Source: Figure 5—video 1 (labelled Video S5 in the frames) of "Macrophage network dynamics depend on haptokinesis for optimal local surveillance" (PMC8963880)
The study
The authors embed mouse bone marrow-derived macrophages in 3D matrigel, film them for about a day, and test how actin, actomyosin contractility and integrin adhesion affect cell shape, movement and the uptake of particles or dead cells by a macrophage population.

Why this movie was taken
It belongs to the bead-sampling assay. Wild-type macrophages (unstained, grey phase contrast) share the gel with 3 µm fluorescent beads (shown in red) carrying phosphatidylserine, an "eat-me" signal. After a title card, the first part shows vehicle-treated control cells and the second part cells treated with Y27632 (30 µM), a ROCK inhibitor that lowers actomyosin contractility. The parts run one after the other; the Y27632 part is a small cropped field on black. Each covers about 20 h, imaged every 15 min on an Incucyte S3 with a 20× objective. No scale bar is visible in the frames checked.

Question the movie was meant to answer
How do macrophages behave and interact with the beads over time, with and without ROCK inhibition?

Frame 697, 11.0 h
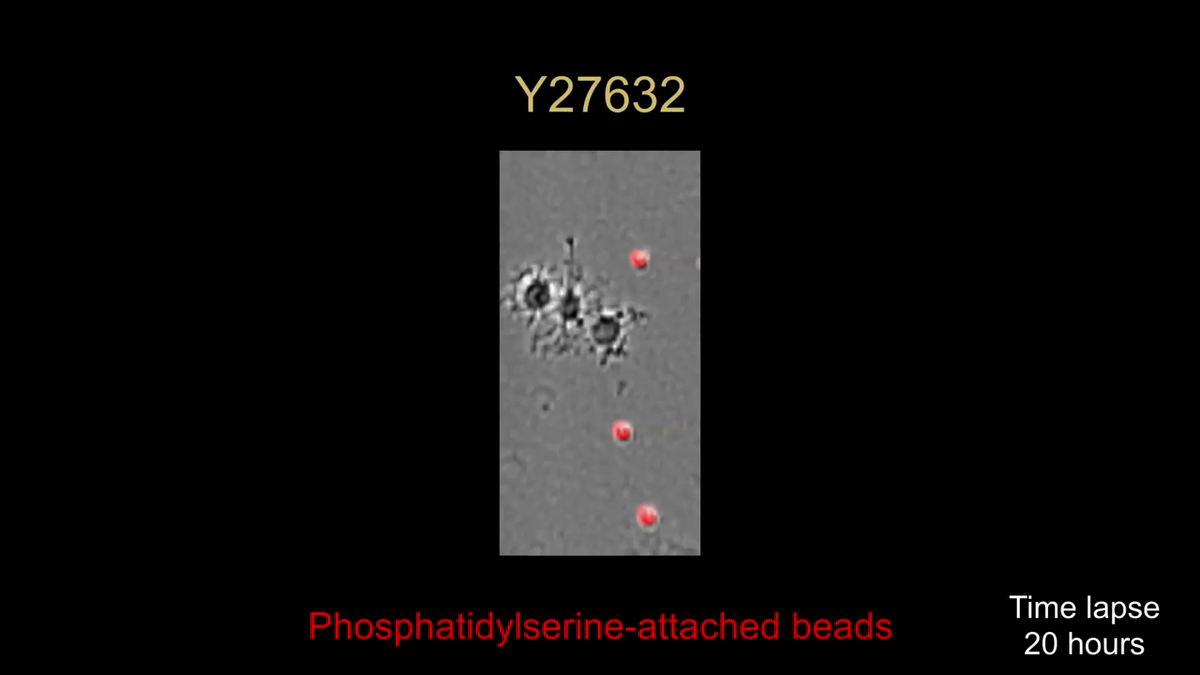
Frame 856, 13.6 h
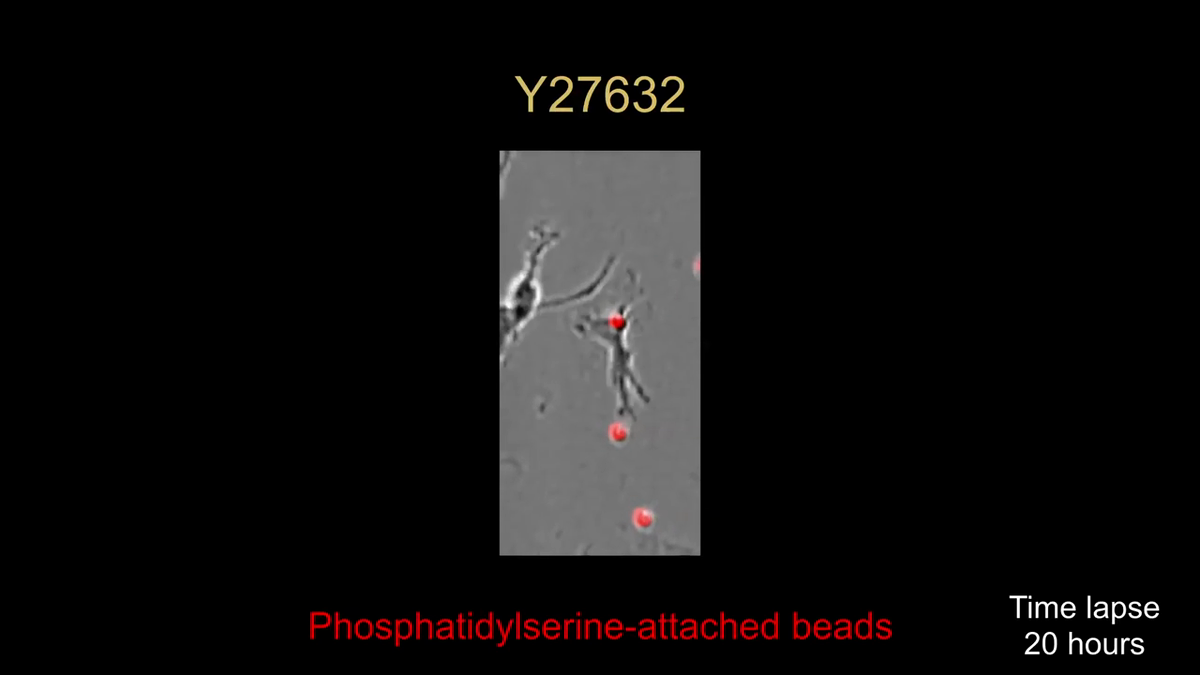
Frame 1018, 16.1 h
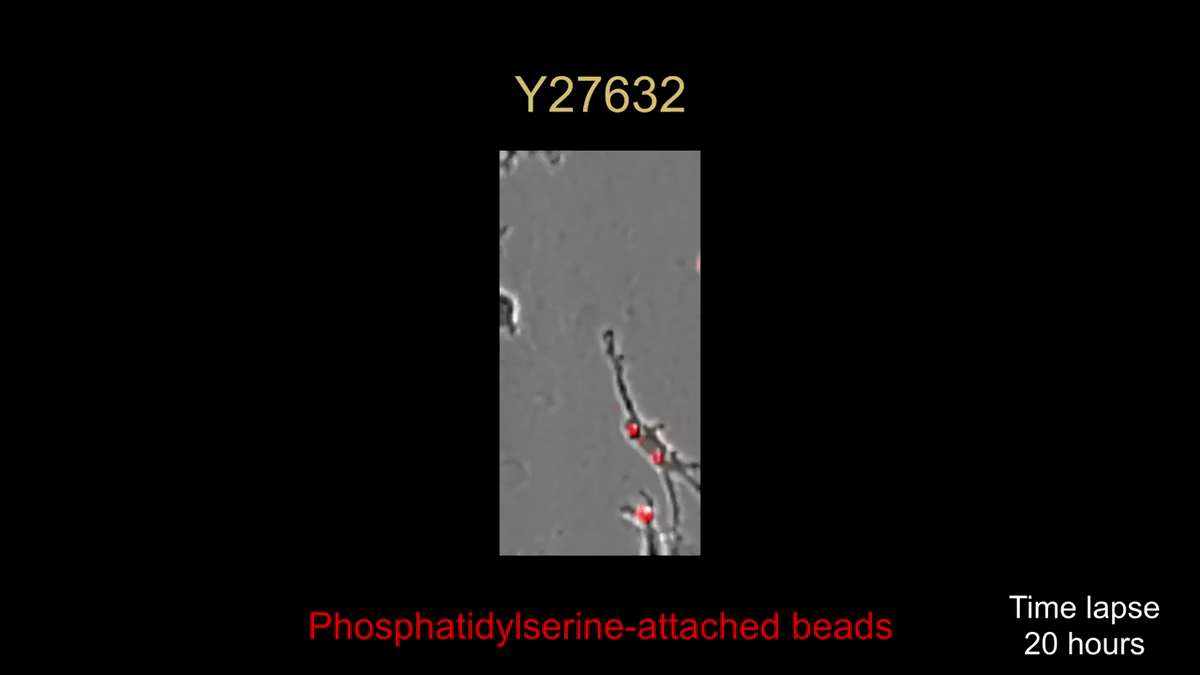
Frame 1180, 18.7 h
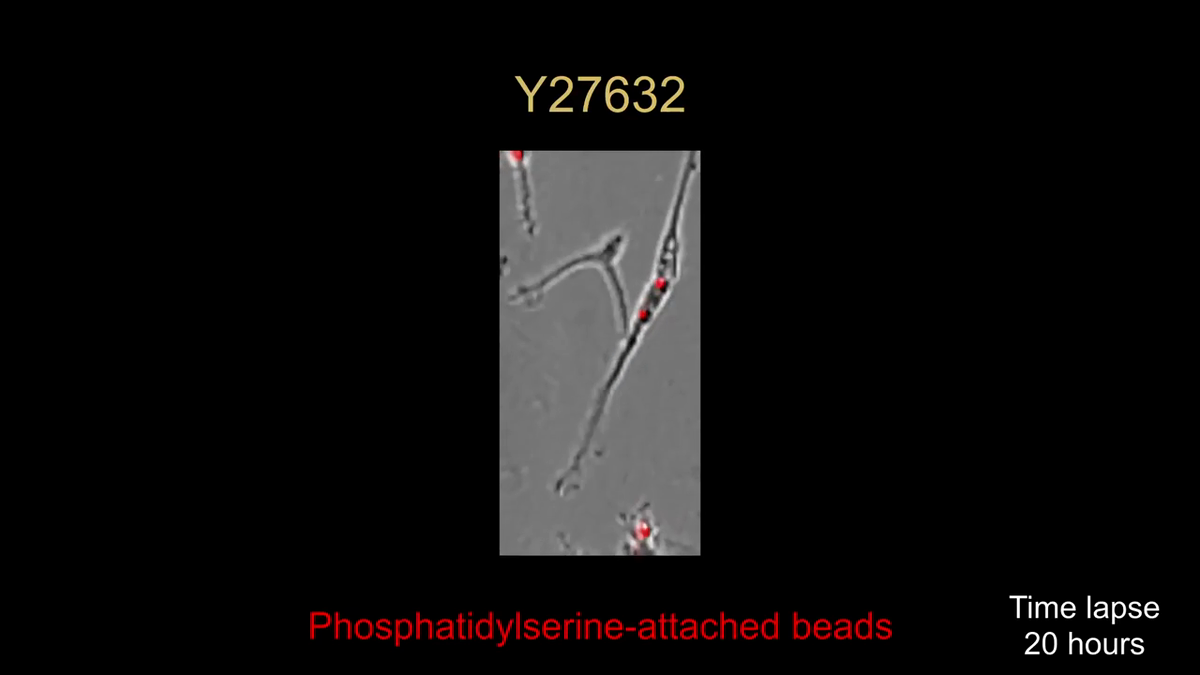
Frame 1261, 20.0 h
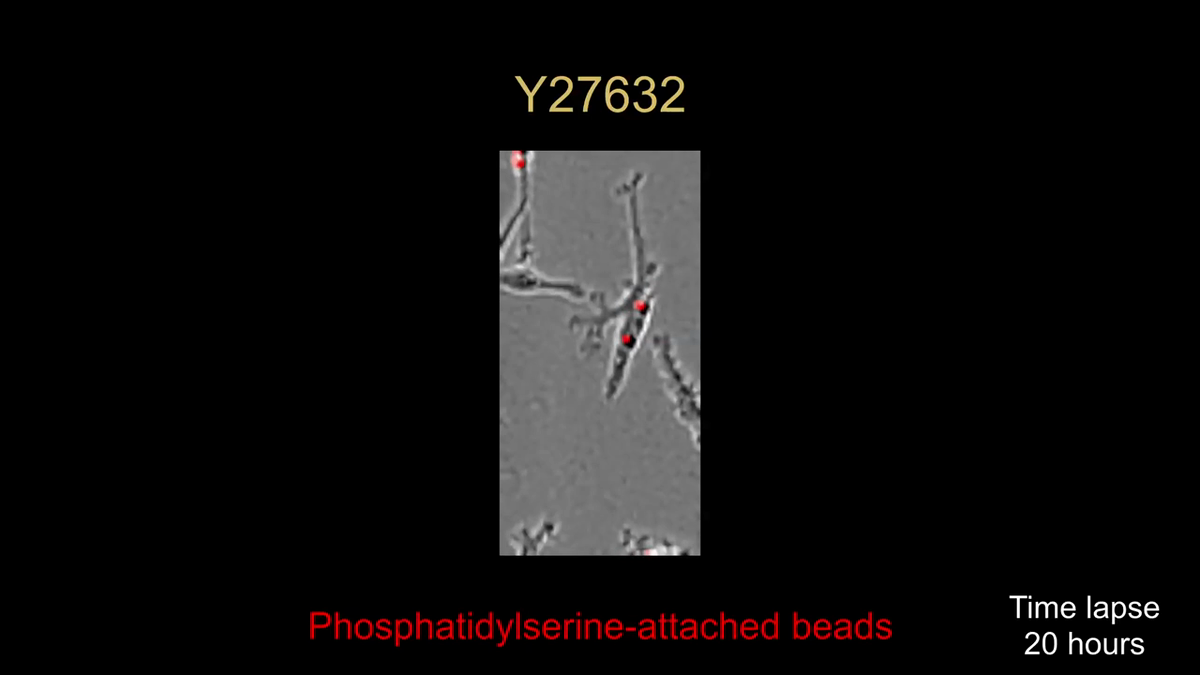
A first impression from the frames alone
Captured beads come together in control cells but stay apart in the ROCK-inhibited cell. In the control, two beads form one overlapping cluster soon after the second capture (about 5.1-5.7 h). In the later loaded cell they go from clearly separated (8.6-9.1 h) to touching (10.3 h, held image). In the Y27632 cell the two beads keep a gap of very roughly two bead widths, centre to centre, from about 16.0 to 19.4 h. They do so through spindle, star and spindle shapes and changes of body axis. In other cells phagosomes move toward the cell centre on microtubules with dynein, so convergence is expected. A persistent gap could mean that the nucleus sits between the beads in a thin spindle, that ROCK inhibition impairs phagosome clustering, or that one bead is attached to the surface. The notes use co-movement only as evidence for uptake and do not discuss spacing. Only one treated cell and at most two control cells were seen, with no depth information.

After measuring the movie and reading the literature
Swallowed beads stay apart in one treated macrophage
In one drug-treated macrophage two swallowed beads moved toward each other and then stayed a steady distance apart for about nine hours, while beads in one untreated cell ended up touching; with one such cell per side, neither the drug nor any other cause can be credited.

A macrophage that swallows two particles usually draws each toward its centre. The first reader noticed that beads in untreated cells came together while those in a ROCK-inhibited cell stayed apart. The tests that would settle why (a nuclear stain, depth, more two-bead cells, other inhibitors) cannot be run on these movies, so only the geometry is shown.

The gap is real in 1 of 1 treated cell, with a correction. Each image lasts six file frames, so each part spans 20 h. The second bead is caught at about 6.75 h with the beads 106 px apart. They close to about 50 px within an hour, so inward movement works. From 8 to 13 h after capture the distance averages 32.5 px (27-39 px, 20 images) while the cell turns and changes shape. A plateau with a floor suggests a spacer. In 4 of 8 enlarged frames the beads sit near the ends of the cell-body swelling; in 2 of 8 they sit at branch points, which does not fit a nucleus so well. The inner beads lose 38% of their red signal between 10-12 and 14-16 h, a free bead 10%. This suggests ingestion, though the free bead fades about 27% overall and focus may contribute.

In the control, one pair merges within 45 minutes of the second capture, though it is unresolved and could be projection or quenching. The re-entering cell swings between 24 and 59 px for 2.5 h, then falls to 9-20 px in its last seven images. At matched times the treated and control cells do not overlap, but the authors track both control episodes as one cell (Figure 5G), so this is one cell against one, and they differ in shape.

Separation may not be unique to the drug: one untreated wild-type spindle cell in Figure 7-video 2 carries neutrophil cargo 30-56 px apart in many images, although the spots sometimes merge and the cargo differs.

The paper prints the same cells, apart in Figure 5H and touching in Figure 5-figure supplement 1B, without comment on spacing in the passages read. Figure 5-figure supplement 2 was not opened. In print, 3 um phagosomes travel to the nucleus and become passive there (PMC5719076); arrival from opposite ends could leave such a gap.

I favour a nucleus-as-spacer account (about 45%, inferred) or cell-to-cell chance (about 38%); a contractility effect stands at about 8-9%. Bead separation in many two-bead cells per condition, with a nuclear label in 3D, would decide.

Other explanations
1. Chance difference between single cells, in shape and direction of entry, without a drug effect (about 38%; may overlap with the nucleus account). For: 1 treated against 1-2 control cells; 1 untreated WT cell keeps cargo apart in many images; control B also had 24-59 px for 2.5 h. Against: at 2.5-4.5 h after capture the two cells do not overlap (32-56 vs 9-20 px; 1 cell against 1 cell).
2. ROCK/myosin inhibition directly weakens phagosome clustering (about 9%). For: right direction, gap lasts about 9 h. Against: inward movement intact, n=1, shape confounded, no paper found linking them.
3. One bead on the surface or not ingested (about 5%). Against: both beads travel with the cell for 13 h and lose more signal than a free bead; but focus changes could also dim them, and the signal rose slightly at 16-18 h.
4. Imaging artefact (about 3% for the treated gap; more likely for control A's overlap). Projection can hide a gap but cannot create a sustained in-plane one; panel scale may differ slightly, not 2.5-fold.

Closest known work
PMC5719076 (opened, passages read): nearest result. Same: 3 um particles in macrophage phagosomes, persistent transport to the nucleus with dynein strongly involved, passive phases after arrival. Differs: single IgG-particle phagosomes tracked over minutes; no ROCK inhibitor in the passages read; no distance between two phagosomes. PMC4752818, PMC13507173, PMC11130734, PMC9512794 (not opened, search abstracts only): motor forces, dynein clustering and direction of transport. Searches for ROCK or myosin II with phagosome position, and for spacing around the nucleus, returned nothing closer. Left as new: only the hours-long steady gap in one ROCK-inhibited cell in 3D gel.

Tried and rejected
File time as real time: rejected, images are held for 6 frames. 'Beads simply stay apart': rejected, distance falls from 106 to about 33 px. Surface-bound bead: disfavoured, not excluded. Frame 1123 distance: mis-detection, removed. Two independent control cells: not safe, Figure 5G tracks them as one. Integrin-null movie as a control: second bead too late. WT cell 3 as a clean control: only suggestive, since its cargo spots merge at times and are neutrophils, not beads.

